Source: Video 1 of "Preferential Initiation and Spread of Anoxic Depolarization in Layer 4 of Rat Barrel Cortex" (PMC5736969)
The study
The authors deprive live brain slices of rat somatosensory (barrel) cortex of oxygen and glucose (OGD) to mimic ischemia, and use optical imaging and field-potential recordings to study anoxic depolarization (AD), a collective depolarization of neurons accompanied by a change in light transmittance.

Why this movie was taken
It is one of several examples of how AD behaves in different slices. A 400 µm thalamocortical slice from a 16-23-day-old Wistar rat is transilluminated at 775 nm through a 4× objective; there is no fluorescent marker. Left, 'OIS': optical intrinsic signal, the change in transmitted light relative to a pre-OGD baseline (brighter = more light transmitted). Right, 'AD front': the first derivative of the OIS in colour (dark blue = little change; warmer = faster increase). Labels between the panels mark the depths of layers L2/3, L4 and L5/6. The printed clock runs from 0 to 40 s over 41 frames, about 1 s apart; playback is 5×. Its zero is not stated to be OGD onset. No scale bar.

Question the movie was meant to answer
Where in the imaged cortex does the optical signal change during OGD, and how does that change move, if at all, over time?

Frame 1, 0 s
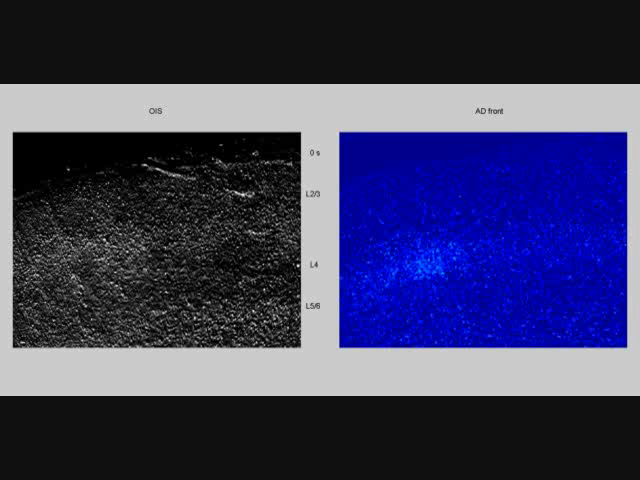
This is a living slab of barrel cortex, cut so that its layers run from the pial edge through L2/3 and L4 to L5/6. L4 neurons normally receive the whisker input from thalamus and pass it to the layers above and below. All of these neurons depend on Na⁺/K⁺-ATPase, fuelled mainly by oxidative metabolism, to hold their ion gradients, while astrocytes help clear K⁺ and glutamate. OGD removes the fuel. From other work, failing pumps let extracellular K⁺ and glutamate rise until neurons depolarize together; Na⁺, Cl⁻ and water then enter, and cell swelling is thought to reduce scattering so that more light passes. The experiment asks where this collapse starts and whether it recruits neighbouring tissue.

The cortex is probably already at ignition: one patch centred at L4 depth shows a clearly raised rate of transmittance increase. A much fainter band of raised rate runs along L4 to the edge of the field, while L2/3 and L5/6 stay near background, so the whole layer may already be swelling slowly. In hypoxic hippocampal slices a modest swelling signal, probably partly glial, likewise precedes depolarization (PMC3430631). The OIS is only faintly brighter at the patch, as expected if little change has accumulated. Thin bright streaks near the pia lack a matching rate signal, so they are more likely displaced edges or vessels than depolarizing tissue. Optics alone cannot confirm depolarization, and one frame cannot show spread.

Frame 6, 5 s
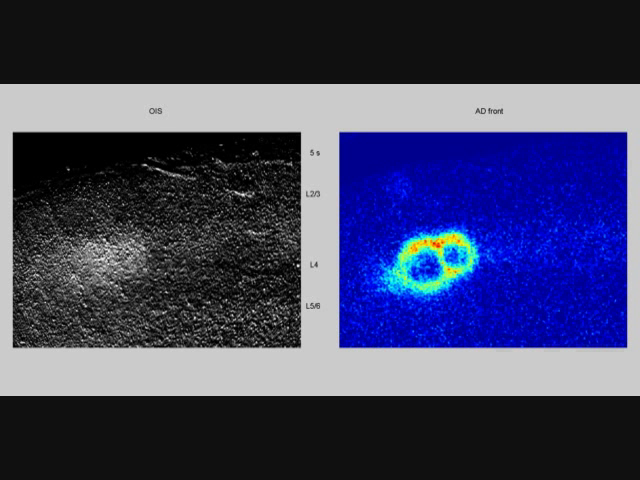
The L4 tissue has ignited, and the collapse is now spreading into its neighbours. The first patch sharpens over about 2 s, then a second focus beside it in L4 becomes distinct, so the single patch I described is really two adjacent sites, perhaps neighbouring barrels, though barrel borders are not marked. Both then hollow into expanding rings that join. Inside, the rate falls back while the OIS keeps brightening; both centres will probably go on swelling, only more slowly than the tissue at the rim.

Such a ring fits regenerative recruitment, in which K⁺ and glutamate from depolarized cells push adjacent, energy-starved neurons past threshold. Staggered local pump failure could mimic this. The rate is highest mainly along the rim facing L2/3, including where the rings meet, possibly because both foci load that tissue.

L4 beyond the rings is not at rest. A weak tongue extends along the layer from the first ring, and on the opposite side the band of slow brightening reaches the field edge; over these 5 s it gains several times more transmittance than L2/3 or L5/6. L4 as a whole is probably drifting toward failure before the front arrives.

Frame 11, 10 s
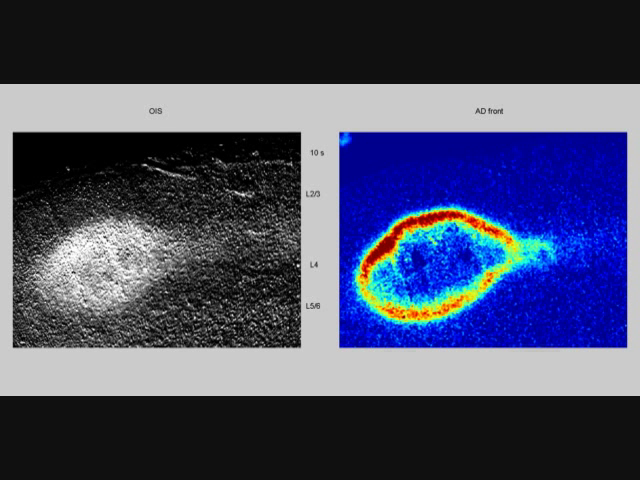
The two L4 foci have fused into one depolarization front that is invading the layers above and below. Where the rings met, the wall between them fades within about 2-3 s, as expected if colliding waves find only tissue that has already collapsed. The shared rim keeps expanding, upward into lower L2/3 and downward into L5/6, while the OIS inside brightens. At the first site the rate, which had dipped when the ring hollowed, rises again for about 2-3 s before falling, so swelling there may come in two steps. The rate is now lowest around the two original sites and moderate elsewhere inside, so recently recruited cells are probably still swelling.

The front advances farthest along L4. On one side a weak patch of rising transmittance appears ahead of the tip, roughly as far away as the two foci lie from each other, and then joins it as a tongue. L4 is therefore recruited there partly in jumps rather than as a smooth rim. Cells in that patch are probably already close to failure, through their own energy loss, K⁺ arriving from the front, or both; the slow brightening all along this stretch of L4 favours a share for their own energy loss. The L2/3-facing rim still changes fastest; optics cannot say whether depolarization or swelling differs there.

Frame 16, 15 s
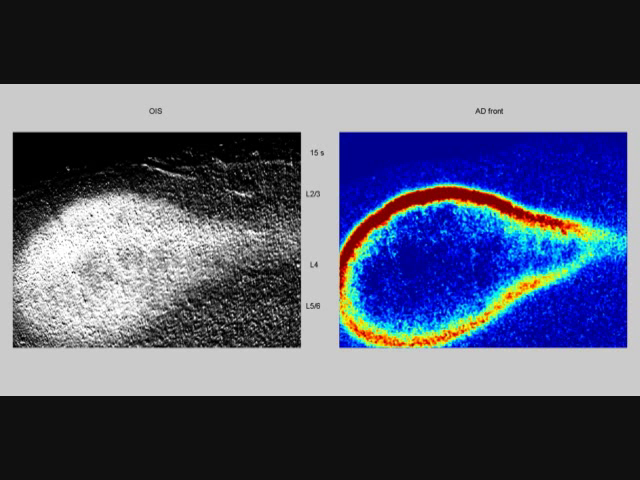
Collapse is now running along L4 as a leading wedge and spreading from it into the layers on either side. In 5 s the L4 tip advances roughly two to three times as far as the rims facing L2/3 and L5/6 and reaches the edge of the imaged field. In other work on the same cortex, L4 neurons tolerate OGD less well than L2/3 neurons (PMC7643106), which fits. The fast run is one-sided, however: the opposite L4 end leaves the field no faster than the rims. It coincides with the stretch of L4 that was already brightening slowly, so pre-existing energy failure probably helps the front along. At the tip the rate rises weakly and diffusely, and the advance is uneven; sharper rims form behind it along both flanks.

The notch where the two rings met has smoothed into one arc. That fits contiguous recruitment, since lagging tissue receives K⁺ and glutamate from both sides, though graded pump failure remains possible. The L2/3-facing rim has thickened and changes fastest, while the outermost L2/3 remains unrecruited.

Behind the front, the rate falls over a wider area but transmittance stays high, so swelling is levelling off. Tissue near the original foci looks less bright than its surroundings, for two different reasons. A patch beside the first site has peaked and lost a little transmittance, which early dendritic beading could cause by raising scattering. At the second site the signal is still creeping up toward a lower level.

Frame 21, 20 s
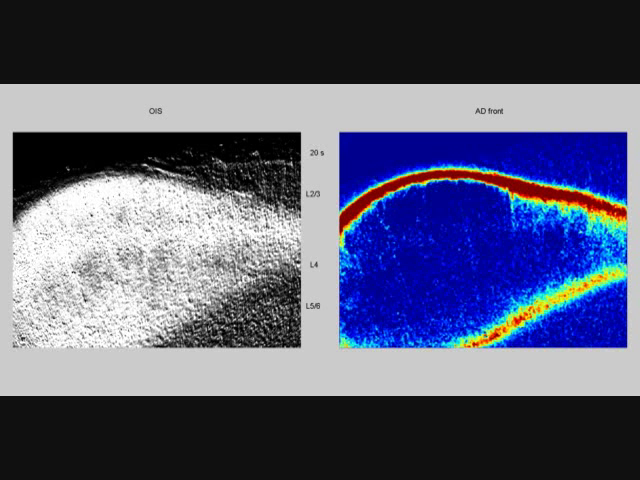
The depolarization has split into two fronts moving apart, one through L2/3 toward the pia and the other through L5/6 toward the white matter. The split is geometric: once the L4 wedge crosses the edge of the field, its two flanks no longer meet in view. Both keep moving into unrecruited tissue, consistent with each depolarizing strip loading the next with K⁺ and glutamate.

The superficial front is narrow and changes fast, while the deep one is weaker and more diffuse, perhaps reflecting differences in cell density, swelling or myelin scattering. Most tissue between them now has a low rate yet stays bright. Late-recruited tissue behind part of the L2/3 front is still changing.

Several less-bright patches separated by paler strips now stand out in a row along L4, probably barrels and septa. Several of these patches were already faintly darker in the first frame, which favours a standing difference in how barrels swell or scatter. The patch beside the first focus has also lost about a tenth of its gain since 11 s, and its outer neighbour slightly less, so delayed beading may add to the pattern there; the remaining patches have mostly just levelled off lower.

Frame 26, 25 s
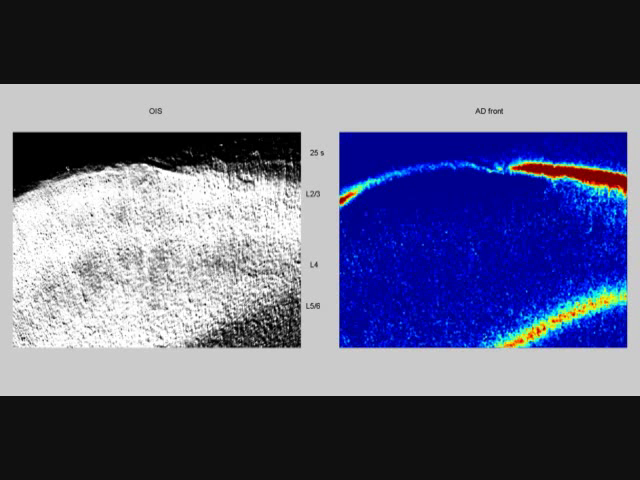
The superficial depolarization is running out of tissue to recruit. Along the crest and the neighbouring arc, where L2/3 had collapsed earliest, the front advances only a little further, stalls near the apparent pial edge and fades over about 3 s. That leaves a strong segment on the later-recruited flank and a small remnant at the opposite edge of the field. Near the surface there is probably no excitable tissue left ahead to fire. Sparse cell bodies or greater K⁺ loss to the bath could also weaken the signal there.

Tissue behind the faded stretch is still bright, but it has already passed its maximum. Transmittance under the crest peaks at about 22-23 s and is falling by 25 s, and the first-recruited lower L2/3 slips too. Energy is still withheld, so this is unlikely to be repolarization; more probably scattering is starting to rise inside swollen tissue.

On the later flank, the front keeps climbing toward the pia, trailed by slower swelling. The deep front continues toward white matter, somewhat slower than this flank and still diffuse, leaving deeper L5/6 uncollapsed.

The L4 patches hold their positions at a low rate, favouring a stable barrel-related difference over a continuing local process.

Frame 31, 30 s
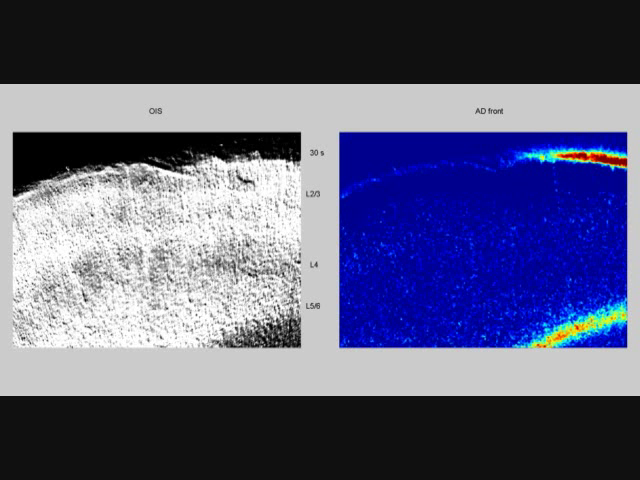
The superficial depolarization is now reaching its limit on the later flank too, while the deep wave continues. The L2/3 front climbs to the apparent pial edge, thins, and weakens first beside the already-collapsed crest, leaving its strongest stretch toward the edge of the field. Its trailing swelling signal has dropped to background, and high transmittance now extends nearly to the surface. The remnant on the opposite side fades within about 3 s. This staggered ending fits each stretch running out of recruitable tissue when its front arrives; a simultaneous loss of drive would have stopped them together.

The deep front advances steadily through L5/6, still broad and weaker, and the unrecruited wedge ahead of it shrinks. Nothing here suggests that this tissue resists collapse.

Beneath the crest, the tissue now darkens under a thin bright margin: about a quarter of its gain in transmittance has gone within 8 s of its peak, and L2/3 below loses a smaller share. The rate map shows only increases, so it hides this. In other work terminal depolarization beads dendrites quickly, which scatters light and lowers transmittance in swollen tissue (PMC3137632), and beading is the likelier cause here. Slice-edge movement alone fits poorly, since the loss reaches well into L2/3 and in this preparation borders begin to shift minutes after the depolarization (PMC6305551). L4 and L5/6 stay bright.

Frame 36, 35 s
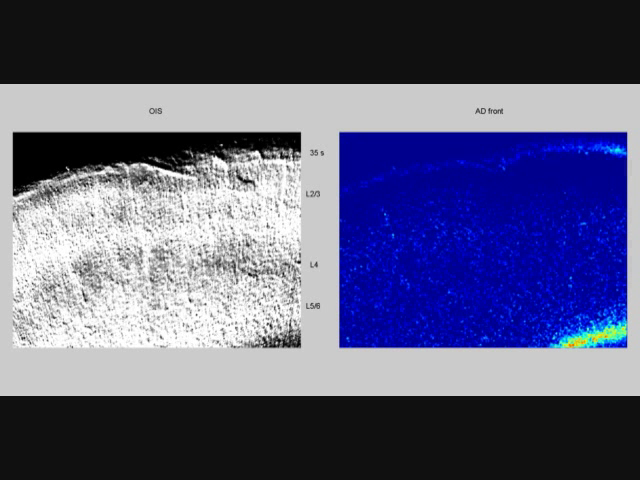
The superficial depolarization has almost burned out, leaving the deep wave as the main active front. On the later L2/3 flank, the front creeps the last short distance to the apparent pial edge. It fades over about 4 s, first on the crest side, until only a weak remnant lasts at the field edge. This again fits exhaustion of recruitable tissue, because the L5/6 front keeps moving toward white matter over the same seconds. Only a small corner of deep cortex remains uncollapsed.

Beneath the pia, the loss of transmittance is now large and spreading. Under the crest about two fifths of the gain has gone. The later flank, which peaked only at about 30 s, has begun the same decline. L2/3 also looks smoother and lower in the rate map than deeper layers, because decreases fall below its colour scale. The decline follows each stretch's own front by a few seconds, so a scattering rise triggered by the depolarization, probably dendritic beading, is more plausible than one movement of the whole edge. The L4 patches stay unchanged, and L4 and L5/6 behind the fronts remain bright, so the decline belongs to the superficial layers.

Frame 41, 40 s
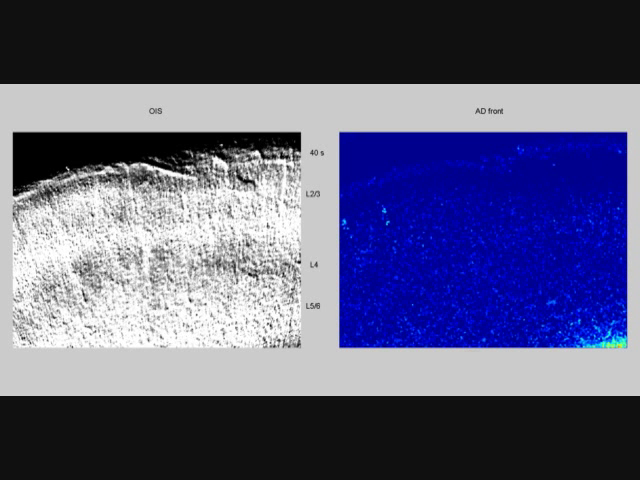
The collapse has now swept nearly all the imaged cortex, and the deep wave is moving out of view toward white matter. Its strip of rapid change shrinks steadily into the last corner of L5/6, where the dark, unrecruited tissue brightens in the OIS. This is mainly the front crossing the edge of the field, so its end cannot be judged. The superficial remnant disappears within about 2 s, leaving no active front in L2/3.

Under the pia, transmittance keeps falling: about half of the gain is gone beneath the crest and about a third along the later-recruited flank, with a smaller loss through the rest of L2/3. The flank lags the crest by about 7 s, nearly the delay between their fronts. That order favours a delayed scattering rise, perhaps dendritic beading, over edge movement alone. L4 and L5/6 stay bright and the L4 patches persist. The superficial loss is not evidence of repolarization, which OIS cannot report.

Overall, the signal began at two L4 sites, ran along L4, then invaded L2/3 and L5/6. Contiguous spread suggests K⁺- and glutamate-driven recruitment of energy-starved tissue, but optics alone cannot exclude graded pump failure.

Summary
Barrel cortex neurons rely on ATP-driven Na⁺/K⁺ pumping to stay polarized. From other work, OGD starves the pumps, extracellular K⁺ and glutamate rise, and neurons depolarize together; ion and water entry swells cells, which probably lets more light through. Here, one raised-rate patch at L4 depth (0 s), within a faint band along L4, resolved by 5 s into two adjacent foci, whose expanding rings had fused by 10 s. Collapse then ran fastest along one side of L4, partly in jumps, reaching the field edge by about 15 s, while its flanks invaded L2/3 and L5/6. By 20 s two fronts were separating. The superficial one ended near the apparent pial edge, first over the early-recruited crest (about 25 s) and on the later flank by 35-40 s. The broader deep front was leaving view at 40 s. Behind the fronts L4 and L5/6 stayed bright, but superficial tissue peaked within a few seconds and then darkened, losing about half of its gain under the crest by 40 s.

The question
The optical change starts in L4 and moves as a propagating front, first fastest along L4, then toward the pia through L2/3 and toward white matter through L5/6, until nearly all imaged cortex has changed. The movie answers this clearly for this slice and field: 0-5 s show the origin, 10-15 s the fusion and L4 spread, 20-30 s the separating fronts, and 40 s the near-complete sweep. It answers mechanism only partly. Contiguous spread favours recruitment by K⁺ and glutamate, but the slow brightening of L4 ahead of the front suggests local energy failure also contributes. A companion movie of a slice cut below L4 supports recruitment: the front passes the cut on its superficial side, then one limb curls back beneath it. Optics alone do not prove depolarization. Timing after OGD onset, absolute speed and the deep endpoint remain unknown.

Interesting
First, dim patches separated by paler strips persist along L4 from 20 s, and several are faintly present at 0 s. They may be barrels and septa that swell or scatter differently, and the two foci may be neighbouring barrels. I am moderately confident of the first idea, less of the second. Cytochrome oxidase staining of the same slice, registered to the OIS, would test both.

Second, L4 brightens slowly out to the field edge from the start, and a separate weak patch lights up ahead of the front at about 8 s before joining it. L4 cells there may already be near failure, or K⁺ may arrive early. I am confident of the signal, less of its cause. K⁺-sensitive electrodes and whole-cell recordings ahead of the front, with and without a cut across L4, could separate these.

Third, subpial tissue darkens a few seconds after its own front passes, at the crest from about 23 s and on the flank from about 30 s, and two companion slices show a similar subpial band. Delayed dendritic beading could raise scattering (PMC3137632); edge movement fits less well, because slice borders in this preparation start to shift only minutes later (PMC6305551). Confidence is moderate that the loss is real, low for the cause. Two-photon imaging of labelled dendrites alongside OIS, with motion tracking, would distinguish them.

